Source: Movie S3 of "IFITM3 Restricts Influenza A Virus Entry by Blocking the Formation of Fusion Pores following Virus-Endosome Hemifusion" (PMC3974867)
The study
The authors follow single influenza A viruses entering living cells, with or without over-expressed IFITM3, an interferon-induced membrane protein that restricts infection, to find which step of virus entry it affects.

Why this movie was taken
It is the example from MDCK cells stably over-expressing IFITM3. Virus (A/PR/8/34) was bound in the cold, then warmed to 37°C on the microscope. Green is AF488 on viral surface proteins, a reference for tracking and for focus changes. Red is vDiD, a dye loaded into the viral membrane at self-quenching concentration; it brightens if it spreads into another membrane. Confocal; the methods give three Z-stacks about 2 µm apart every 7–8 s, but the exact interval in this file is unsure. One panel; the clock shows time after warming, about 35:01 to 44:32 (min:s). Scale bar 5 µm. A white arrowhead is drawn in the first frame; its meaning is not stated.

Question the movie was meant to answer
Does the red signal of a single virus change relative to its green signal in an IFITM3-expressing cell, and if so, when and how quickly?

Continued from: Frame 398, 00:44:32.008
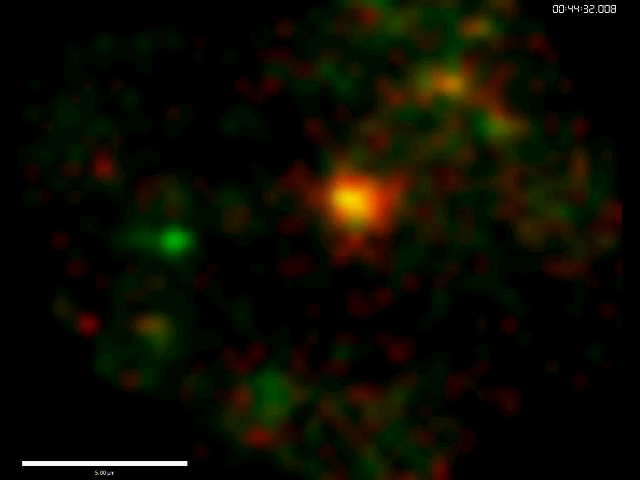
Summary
Influenza virions reach endosomes after uptake, where acid-triggered haemagglutinin can merge their envelope with the host membrane. vDiD reports this lipid mixing by dequenching, while AF488 marks the viral proteins. Neither reports pore opening, pH or IFITM3 itself.

From 35:01 to about 37:13, the virion or cluster marked by the first arrowhead was AF488-dominated, with brief or partial vDiD overlap. From 36:49 it ran more than 2 µm, then turned and travelled over 5 µm inward by 37:49, probably in a motor-driven endosome. At 37:19, during this travel, it became much richer in vDiD. vDiD fluctuated until a second increase around 38:13–38:19, when AF488 also brightened, and the authors' "Hemifusion" label followed at 38:25. The endosome slowed over the next minute or so, then stayed bright and nearly stationary until 44:32, its dye changing shape without a further step. It can be followed through every image, though it dimmed at 37:01–37:13, so it is very probably one particle throughout. Virions across the cell showed no lasting change. A cluster at the margin gained vDiD slowly and irregularly, and remains undecided.

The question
Yes: in one virion or cluster, vDiD rose strongly relative to AF488 despite IFITM3 over-expression. vDiD roughly tripled between the 37:13 and 37:19 images, only about 6 s apart, held for about a minute, then reached almost six times its starting level by about 38:20–38:37, while AF488 rose about one and a half times. The ratio went from about 0.3 to near 1, then about 1.3, without a clear trend to 44:32. The 38:37 and 41:13 frames show it best, against the same particle at 35:01.

The movie answers clearly that the ratio changed and, to within an image or two, when. How fast is less certain, because defocus blurs the onset and near-saturated display could hide a slow rise. Lipid mixing is therefore possible with IFITM3 present. One clear event, without an MDCK control cell or pore marker, cannot show its frequency or a later block. Other work found that influenza virus hemifuses in IFITM3-containing endosomes but fails to release its contents (PMC6347298).

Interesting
1. The vDiD-rich zone was uneven and sometimes 2.5–3 µm wide. Dye in one continuous membrane should even out quickly, so this may be clustered vesicles or a reshaping endosome. The virus may also contact vesicles inside the endosome, as tomography found in IFITM3-expressing cells (PMC13098200). Similar ragged halos appear in the companion A549 examples with and without IFITM3 over-expression, so they are not specific to IFITM3. The unevenness is fairly certain, its cause is not. Rab7 or LAMP1 labelling with faster super-resolution imaging, or correlative electron microscopy, could distinguish them.

2. AF488 stayed concentrated for about seven minutes after the rise. This would fit hemifusion without a wide pore, but AF488 also stays concentrated after the rise in the companion A549 example without IFITM3 over-expression, so it is not diagnostic. Confidence is low. A viral content marker or labelled ribonucleoproteins, compared with and without IFITM3, would test it.

3. Rapid travel began about 25 s before the ratio rose, and near arrest followed. Transport may deliver virus to a more acidic compartment, which then tethers. With one particle this may be coincidence, so confidence is low. Many tracks combined with a pH sensor, and nocodazole or dynein inhibition, would show whether motion precedes lipid mixing.

